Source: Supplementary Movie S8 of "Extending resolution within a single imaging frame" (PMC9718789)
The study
The authors present Mean-Shift Super Resolution (MSSR), an image-processing algorithm that sharpens fluorescence images, either one frame at a time (sf-MSSR) or by combining a stack over time (t-MSSR). They try it on many samples, including live mouse sperm during acrosomal exocytosis, when the plasma membrane and the acrosome in the sperm head fuse.

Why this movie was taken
Bursts of 100 images were recorded every 30 s for 20 min. This movie shows the 100 frames of the burst labelled t0 (taken to be the first time point), each processed singly with sf-MSSR; a companion movie shows t13. Live capacitated sperm from CD1 mice, stuck to a concanavalin-A-coated coverslip; 100x objective. Magenta: FM4-64, which fluoresces when bound to membranes. Green: SiR-actin, marking F-actin. One merged panel, a small region of a sperm cell. The printed clock runs from 0.03 to 3.00 s ("seg" = seconds), about 0.03 s per frame. Scale bar 1 µm.

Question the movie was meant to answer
How are the membrane and F-actin signals arranged at this time point, and what, if anything, changes from frame to frame within 3 s?

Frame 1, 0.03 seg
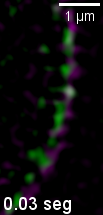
The convex margin of a live, capacitated mouse sperm head is at rest here, with F-actin lying in patches just beneath the membrane. The lower stretch of this edge curves toward the hooked tip of the head, and the upper stretch lies farther from it. Here the plasma membrane covers the acrosome, a single large secretory vesicle. From other work, actin polymerizes during capacitation and protects against premature exocytosis, until gelsolin freed by a calcium rise breaks filaments down (PMC10707520); in pig sperm, capacitation also docks the two membranes through stable SNARE complexes without fusing them (PMC2887851). FM4-64 reports membrane and typically brightens when fusion exposes acrosomal membranes to the dye; SiR-actin reports filaments. This burst tests how stable that arrangement is over 3 s.

The FM4-64 line is thin, curved and uneven, with no broad bright membrane that would suggest exocytosis has spread here, though one frame cannot establish fusion state. F-actin forms separate clusters, a few hundred nanometres to over half a micrometre long, mostly on the cytoplasmic flank of the membrane, with more puncta deeper in the head. The signals overlap at a few sites, most strongly about midway along, possibly where filaments meet the membrane. Small channel misalignment could alter this offset, and single-frame MSSR can sharpen noise into faint puncta, so isolated spots need to persist before they count as structures.

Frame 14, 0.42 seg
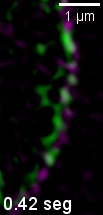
The sperm keeps the same basic layout over these 0.4 s: the plasma membrane stays put and F-actin lies along its same flank, which supports a standing cortical layer. FM4-64 still marks a narrow curved line with no lasting brightening or widening, so nothing here suggests that fusion has begun.

Within that layer, the SiR-actin patches split, merge and shift by a few hundred nanometres between sampled frames. Filament growth, typically well under a micrometre per second in cells, is too slow to rebuild them that fast. More likely, a largely stable, sparsely labelled network is redrawn each time as photon noise is sharpened by MSSR. The branched extension reaching inward midway along is absent 0.06 s earlier, so it is not yet a protrusion.

One F-actin punctum about 0.7 µm inward recurs in most sampled frames and is probably real. The strong midway overlap noted earlier does not hold its place, so it should not be read as a fixed filament–membrane contact.

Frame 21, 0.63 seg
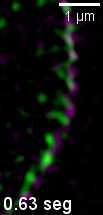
The sperm's cortex holds its arrangement for another 0.2 s, with F-actin still lining the inner flank of a membrane that neither moves nor broadens. The SiR-actin gaps and side branches along the middle stretch are redrawn from frame to frame, so they do not show filaments being severed or built.

The lower, more curved stretch is more consistent: F-actin is centred about 0.2 µm inside the FM4-64 line, against about 0.1 µm farther up, where the two often overlap. In uncapacitated boar sperm the plasma and outer acrosomal membranes lie only about 8–10 nm apart (PMC8708559), so an offset this large does not by itself place the actin between them. Deeper filaments, a tilted membrane or channel misalignment could each contribute.

FM4-64 beads also change place within 0.03 s. Lipid dyes typically diffuse a few hundred nanometres in that time, which should smooth out such gaps, so the beading is probably noise rather than membrane domains or fusion sites.

The inward F-actin punctum, level with the upper stretch, persists through 0.60 s but is faint now; one dim frame does not show disassembly.

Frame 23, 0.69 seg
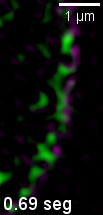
The sperm cortex is still in a steady state, with F-actin lining the inner flank of a membrane that neither moves nor brightens broadly, so fusion still has no visible sign. Midway along, separate SiR-actin patches now read as a nearly continuous band over 1 µm long. Linking them within 0.06 s would need filament growth of several micrometres per second, so the continuity probably reflects which part of a standing network happened to be detected.

F-actin now sits about 0.16 µm inside FM4-64 along the upper and middle stretches, nearly as deep as along the lower one (about 0.18 µm). The distance there was nearer 0.1 µm in earlier frames, so one frame like this narrows the difference between the stretches but does not remove it.

F-actin level with the middle stretch, about 0.6–0.7 µm inward, is clear at 0.63 s, faint at 0.66 s and bright and hooked now. It lies more than 1 µm along the head from the upper punctum that dimmed at 0.63 s, so these are two separate foci. Its recurrence favours a real structure, though not its changing shape.

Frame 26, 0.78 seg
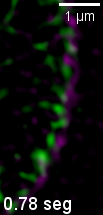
The sperm cortex is still in a steady state: the membrane holds its curve without lasting widening or brightening, and F-actin still lines its inner flank, so fusion has no visible sign. The nearly continuous actin band seen midway along is already gapped by 0.72 s and is a row of short patches now. That quick loss supports the view that its continuity was a detection effect, not filaments being joined and then severed.

FM4-64 now runs almost unbroken along the middle stretch, as expected if one continuous membrane underlies the shifting beads.

At the lower bend, F-actin lay about 0.2 µm inside FM4-64 through 0.75 s but partly overlaps it now. One overlapping frame shows neither a new filament–membrane contact nor the absence of a channel offset.

Inward F-actin level with the middle stretch recurs throughout, strengthening the case for a real structure. It now almost reaches the cortical patch, possibly an actin link into the deeper head, but this bridge must recur to count.

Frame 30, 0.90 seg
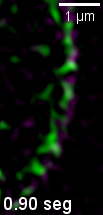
The sperm cortex stays in its steady state: the membrane holds its curve without lasting brightening, and F-actin still lines its inner flank. SiR-actin and FM4-64 now overlap repeatedly along the upper and middle stretches, while F-actin at the lower bend mostly remains slightly inside, as in most frames so far. One fixed channel shift could mimic part of this, because the membrane turns through roughly 45° along its length, so the same shift would separate the signals more at the bend. Noise and membrane orientation could also contribute.

FM4-64 drops out just above the middle at 0.87 s and reappears by 0.90 s. A gap this brief in a membrane that does not move is probably missed signal, not a fusion pore. The lower actin patches round up, split and rejoin within single frames, again too fast for filament turnover.

The inward bridge proposed at 0.78 s does not hold its place, so it is not supported as an actin link. By contrast, F-actin about 0.7 µm inward of the upper stretch stays within roughly 0.1 µm in every frame, as expected of an anchored structure, possibly filaments over the acrosome or deeper in the head.

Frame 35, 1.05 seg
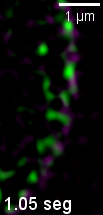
The sperm cortex remains in its steady state: the FM4-64 line keeps its curve without lasting brightening or widening, and F-actin still lines its inner flank, so fusion has no visible sign.

A cortical F-actin patch on the upper stretch recurs in every frame within roughly 0.2 µm, even as it changes from wedge to dim block to bright bead. The inward punctum of the upper stretch also recurs, stretching toward the cortex at 0.99 s, fading at 1.02 s and rounding up brightly now. Persistent position with flickering shape probably reflects anchored filament clusters sampled noisily, not actin assembling and disassembling. The momentary link at 0.99 s is gone one frame later, so it is not a demonstrated bridge.

Actin and FM4-64 overlap in places at the lower bend between 0.93 and 0.99 s, yet the actin there is still centred about 0.15–0.25 µm inside the membrane, against roughly 0.1 µm along the upper stretch. Local overlap therefore does not cancel the difference between the two stretches, although it does not prove a separate deeper layer either.

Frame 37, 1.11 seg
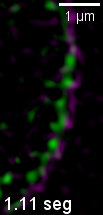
The sperm cortex is still in a steady state: the membrane keeps its curve without lasting widening or brightening, so fusion has no visible sign. F-actin now reads as a nearly continuous beaded chain along the inner flank, but 0.03 s earlier it was separate clumps, so this again looks like a standing network detected more completely, not new filament growth.

Along the middle stretch, an FM4-64 bead lies inward of the actin at 1.08 s, whereas F-actin is inside again now. Filaments could hardly change sides of a membrane that fast, so a single-frame offset or overlap here says little about real layering.

Some actin foci do hold their place. One at the lower bend stays about 0.25 µm inside FM4-64 in all three frames, supporting a local deeper cluster, if not a whole layer. The inward actin level with the middle recurs as its outline shortens, and the upper inward punctum stays put while dimming, probably flicker rather than disassembly.

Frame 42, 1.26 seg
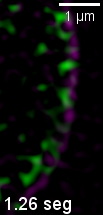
The sperm cortex remains in a steady state: the membrane keeps its curve without lasting widening or brightening, and F-actin still lines its inner flank. The nearly continuous actin chain is broken into separate clumps by 1.17 s, again too fast for filament severing.

The lower-bend focus is now the best-supported cortical cluster. It recurs in every frame within about 0.2 µm, mostly inside FM4-64, while changing from bead to rod to wedge to branched patch. This fits filaments anchored beneath the membrane, with an outline set largely by noise.

The inward actin level with the middle returns to nearly the same place at 1.23 and 1.26 s after dropping out at 1.20 s, so the bead nearer the cortex at 1.20 s is not evidence of transport. The upper inward punctum almost vanishes at 1.23 s, then returns, so fading is not disassembly.

An FM4-64 spot is now enclosed by actin at the lower bend. Fusion can shed vesicles, but one frame does not show one.

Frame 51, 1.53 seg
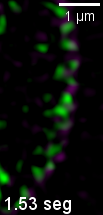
The sperm cortex remains in its steady state past mid-burst: the membrane holds its curve without lasting brightening or widening, so fusion still has no visible sign. The FM4-64 spot enclosed by actin at 1.26 s is no longer enclosed by 1.29 s, so a shed vesicle is not supported.

Cortical F-actin reads as a beaded chain over 1 µm long on the upper and middle stretches at 1.38 and 1.41 s and breaks by 1.44 s. A lower band appears at 1.47 s and is clumps again now, probably one standing network sampled unevenly.

The lower-bend cluster and another focus deeper inside it recur throughout, as anchored filaments should. The upper inward punctum is very faint at 1.41 s and returns. It reaches toward the cortex at 1.44 s, and a thin actin strand crosses the whole gap at 1.47 s, but the punctum is isolated now, so a tether remains unproven.

Inward actin level with the middle now shifts by several hundred nanometres between frames, so I overstated its case as one fixed structure.

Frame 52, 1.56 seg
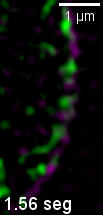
The sperm cortex keeps its steady state: the membrane holds its curve and F-actin still lines its inner flank. At the lower bend, FM4-64 joins from beads into an almost unbroken line. Because its path is unchanged, this fits one continuous membrane detected more completely; fusion would need brightening that lasts.

Just above that bend, F-actin forms a strand over 1 µm long, curving from the cortex into the head through sites where separate clumps lay 0.03 s earlier. Joining them by polymerization would need speeds far beyond known filament growth, so the links are probably standing filaments sampled differently, or noise sharpened by MSSR. The strand must recur to count as a tether.

The lower-bend cluster persists as a bright bead with an inward lobe, inside FM4-64, and the upper inward punctum stays within about 0.2 µm while becoming hooked. The deeper focus now divides into two patches several hundred nanometres apart, so its position is less fixed than I implied.

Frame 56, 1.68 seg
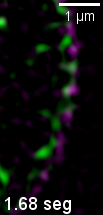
The sperm cortex is still in its steady state: the membrane keeps its curve without lasting brightening, and F-actin still lines its inner flank. At the lower bend, the nearly unbroken FM4-64 line of 1.56 s breaks up by 1.59 s and is now separate beads on the same path, more likely missed signal than membrane vesiculating during fusion.

The long actin strand into the head does not recur. It is in pieces by 1.59 s, so it is not supported as a tether. F-actin near its root does recur just above the bend, as a rod, a clump and now a bright wedge, probably one standing cortical cluster.

The lower-bend cluster stays within about 0.2 µm through every frame, though dim now. The upper inward punctum drops out at 1.59 s and returns.

Deeper in the head, level with the upper stretch, an actin focus is bright in the last three frames at nearly one position. That outlasts single-frame flicker, but could be labelled filaments becoming better detected rather than new polymerization.

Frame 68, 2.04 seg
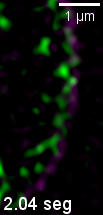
The sperm membrane stays quiet two-thirds through the burst, but the actin against its lower stretch thins: FM4-64 keeps its curve without lasting widening or brightening, so fusion has no visible sign. SiR-actin within about 0.2 µm of the lower membrane averages roughly two fifths less over this interval than in the first 1.5 s, while actin deeper there and the local FM4-64 barely change. Bleaching should dim both actin zones alike, so filaments may be leaving the membrane; a slight tilt or MSSR's uneven brightness could also do it.

The remaining foci look better anchored than their outlines suggest. The upper inward punctum drops out at 1.83 s but otherwise returns close to one place, brightest at 1.98 s and now. Its near-link to the cortex at 1.74 s is gone by 1.77 s, so it is still no proven tether. The deeper focus level with the upper stretch fades around 1.92 s and returns in place, which argues for fluctuating detection rather than new polymerization.

Just above the lower bend, actin now extends about 0.8 µm inward from the cortex, roughly along the path of the 1.56 s strand. That path runs through two foci that have each kept their place, so oriented filaments may lie there, or noise may be joining neighbours.

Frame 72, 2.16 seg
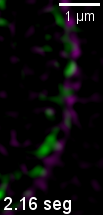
The sperm cortex remains in its steady state: the membrane keeps its curve without lasting brightening, and F-actin still lines its inner flank. At 2.07 s a faint FM4-64 arc, about half a micrometre across, bows inward from the upper membrane like a forming vesicle. Only a short inward limb is left by 2.10 s and nothing by 2.13 s, so noise is likelier than membrane vesiculating during fusion.

The lower-bend actin cluster and the upper inward punctum stay within roughly 0.15 µm throughout, as anchored filaments should, although the punctum is dim now. A bright cortical focus beside the upper-middle membrane at 2.04 s is gone one frame later, too fast for severing.

Above the lower bend, the inward strand breaks into pieces by 2.07 s. An oblique rod returns at 2.13 s and is a shorter, thicker wedge now. This modestly supports obliquely oriented filaments near the cortex, but not the full 0.9 µm reach.

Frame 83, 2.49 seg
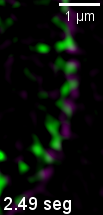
The sperm membrane remains in its steady state, keeping its curve without lasting brightening, and F-actin still lines its inner flank. SiR-actin against the upper membrane now averages about a fifth below its first-half level, joining the earlier thinning along the lower stretch, so part of the cortex may be losing filaments or label without any sign of fusion.

At 2.28 s actin closes into a ring roughly 0.6 µm across at the lower bend, resembling a coat around a vesicle, but it is open by 2.31 s. Smaller loops beside the lower-middle membrane at 2.31 and 2.43 s are equally brief. Actin coats do form on fusing vesicles in some secretory cells, but here no FM4-64 brightening accompanies the loops, so linked noise is likelier.

The upper inward punctum recurs within about 0.2 µm and is bright now. Actin spans the gap between it and the cortex at 2.22 s and again at 2.40 s, each time for one frame. Just above the bend, a focus also holds its place, while its inward strand returns at 2.28 and 2.37 s and is absent at 2.43 s. The focus is therefore better supported than the strand. At the lower bend, actin is now a dim patch at the membrane with a separate focus roughly 0.5 µm inward, an unusual frame for a cluster that has otherwise kept its place.

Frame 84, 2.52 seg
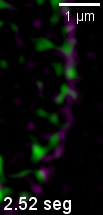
The sperm cortex remains in its steady state over this single 0.03 s step. FM4-64 fills in from separate beads to an almost unbroken line along the upper and middle stretches. Its path and width hardly change, so this fits one continuous plasma membrane detected more completely, not fusion exposing acrosomal membrane.

The upper inward actin punctum holds its place within about 0.1 µm but becomes a wedge, joined by a thin neck to the cortical patch. Similar links appeared at 0.99, 1.47, 1.74, 2.22 and 2.40 s, so returning to this site modestly favours sparse filaments spanning the gap. Two foci roughly half a micrometre apart could also be bridged by noise.

Just above the lower bend, the actin focus persists, but its link switches to a different cortical patch, again supporting the focus over the strand. At the bend, the membrane-side patch brightens, while the separate inner focus is replaced by a thin streak, too fast for filament remodelling.

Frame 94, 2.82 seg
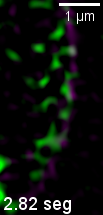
The sperm membrane stays in its steady state almost to the end of the burst: FM4-64 fragments and refills along one fixed path without lasting brightening, and F-actin still lines its inner flank, so fusion has no visible sign. SiR-actin against the upper membrane keeps thinning, to about a third below its first-half level, while actin deeper inside does not.

The upper inward actin punctum keeps its place within about 0.15 µm. Its link to the cortex is visible at 2.52 s and again at 2.58, 2.61 and 2.64 s, the best support yet for sparse filaments spanning that gap, though the gap is open at 2.55 s and links at this rate could bunch by chance. From 2.67 s the punctum is isolated apart from a faint reach from the cortex at 2.79 s, so a standing tether remains unproven.

The lower-bend cluster recurs within roughly 0.25 µm, dim at 2.64 and 2.67 s. Just above it, an inward strand at 2.58 s is gone by 2.61 s. A new actin ring there, about half a micrometre across, is absent at 2.76 s. Without FM4-64 filling it, linked noise remains likelier than a coat around a vesicle.

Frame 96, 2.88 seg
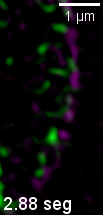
The sperm cortex remains in its steady state: FM4-64 keeps its curve without lasting brightening, so fusion has no visible sign. At 2.85 s FM4-64 runs almost unbroken to the lower bend, then gaps reopen just above it on the same path, as expected of one membrane detected unevenly.

The actin ring at the bend has opened into two patches by 2.85 s, too fast for a vesicle coat to disassemble, so linked noise now explains it better. The focus that formed its upper part stays within about 0.15 µm and is bright now. The lower-bend cluster and the upper inward punctum also hold their places, as anchored filaments should, though the punctum still has no actin link to the cortex.

A faint FM4-64 streak, about half a micrometre long, now lies inside the upper membrane, near the 2.07 s arc. It could be internal membrane if dye had entered, but noise is likelier unless it recurs.

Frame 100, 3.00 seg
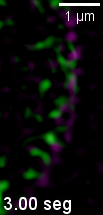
The sperm membrane ends the burst much as it began: FM4-64 breaks up and refills along one fixed curve without lasting brightening, and F-actin lines its inner flank, so fusion never becomes visible in these 3 s. The actin against the membrane does not end as it began: SiR-actin there averages about two fifths below its first-half level along both the upper and lower stretches, against a fall of little over a tenth in FM4-64, while actin more than about 0.2 µm inside is nearly unchanged. Filaments may be clearing from the membrane, but probe loss, a slight tilt or nonlinear processing could contribute. None of this excludes a small or brief pore, and this burst alone cannot say what happens over the minutes that exocytosis typically takes.

The actin focus just above the lower bend stays within about 0.1 µm in all five frames, the steadiest sign here of anchored filaments. The lower-bend cluster and upper inward punctum recur less tightly, within roughly 0.25 µm. The punctum elongates and now nearly rejoins a branched cortical strand. Repeated near-links keep sparse spanning filaments plausible, but no later frame can test this one.

The internal FM4-64 streak of 2.88 s does not recur, so it is not supported as internal membrane. A small FM4-64 loop beside the lower-middle membrane appears only now; a vesicle is possible, but linked noise is likelier.

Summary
In a capacitated sperm head, the plasma membrane overlies the acrosome. From other work, F-actin built during capacitation guards against premature exocytosis until calcium-activated gelsolin breaks it down (PMC10707520), and SNAREs then drive fusion. This movie shows 3 s of that cortex, on the convex edge of the head near its hooked tip, without a visible step toward fusion. FM4-64 follows one narrow curve from 0.03 to 3.00 s, beading and refilling without lasting widening or brightening. F-actin lies along its inner flank, centred about 0.1 µm inside the upper membrane and 0.2–0.25 µm inside the lower. SiR-actin patches join into chains (0.69, 1.11, 1.38–1.41 s), an inward strand (1.56 s) and rings (2.28, 2.82 s), then break up within a few frames. Filament turnover is too slow for this, so the outlines are probably noisy samples of a standing network. Several foci keep their places, including one about 0.7 µm inward of the upper membrane, despite dropouts such as 1.23, 1.59 and 1.83 s. Beneath the flicker one slow change stands out: actin against the membrane fades by about two fifths, from about 1.7 s along the lower stretch and mainly after 2.2 s along the upper, while deeper actin holds.

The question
The movie answers it partly. The arrangement is clear: a single curved membrane with discontinuous F-actin on its inner side, seen at 0.03, 0.90, 1.53, 2.49 and 3.00 s. What changes from frame to frame is mainly the brightness, shape and linkage of patches. FM4-64 patterns are almost unrelated from one frame to the next, as noise on a fixed membrane would be. SiR-actin patterns stay weakly alike for a few tenths of a second, so part of their change is slower than frame noise. The movie cannot cleanly separate nanoscale motion from noise sharpened by MSSR, or exclude a small pore. In the companion t13 movie of this same edge, FM4-64 is many times brighter and fills a band about 1 µm wide, so a large exposure of acrosomal membrane would have been obvious here. Sizes carry an uncertainty of about a fifth, because companion movies of the same crop have a longer scale bar.

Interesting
First, F-actin recurs about 0.7 µm inside the upper membrane in about 95 of 100 frames, where empty sites nearby rarely show signal. I am confident it is real, but not of its compartment. An acrosomal marker with 3D imaging would locate it, and latrunculin should remove filaments that turn over.

Second, the fading of actin against the membrane could be early clearing of the cortex before exocytosis. In a companion movie it is lower still 30 s later along the lower stretch, but the upper stretch has largely recovered. Confidence is low to moderate, since bleaching with probe exchange, tilt or nonlinear processing could contribute. Unprocessed intensities and a fixed-cell bleaching control would test it.

Third, brief actin links between the inward cluster and the cortex recur, notably at 2.22, 2.40, 2.52 and 2.58–2.64 s. Sparse spanning filaments could support the acrosome. Confidence is low, because noise can bridge nearby foci and the bunching is only marginally beyond chance. Averaged images, fixed beads processed as controls, and cryo-electron tomography would test it.

Fourth, F-actin sits 0.1–0.25 µm inside FM4-64, although the plasma and outer acrosomal membranes lie only about 8–10 nm apart in uncapacitated boar sperm (PMC8708559). In the companion whole-head movie actin lies inward of the membrane on both opposite edges, so a simple channel shift cannot explain it all. The actin could be deeper than that gap, or the membrane tilted. Confidence is moderate that the offset is real and low on its cause. Bead registration and an acrosomal-membrane label would decide.

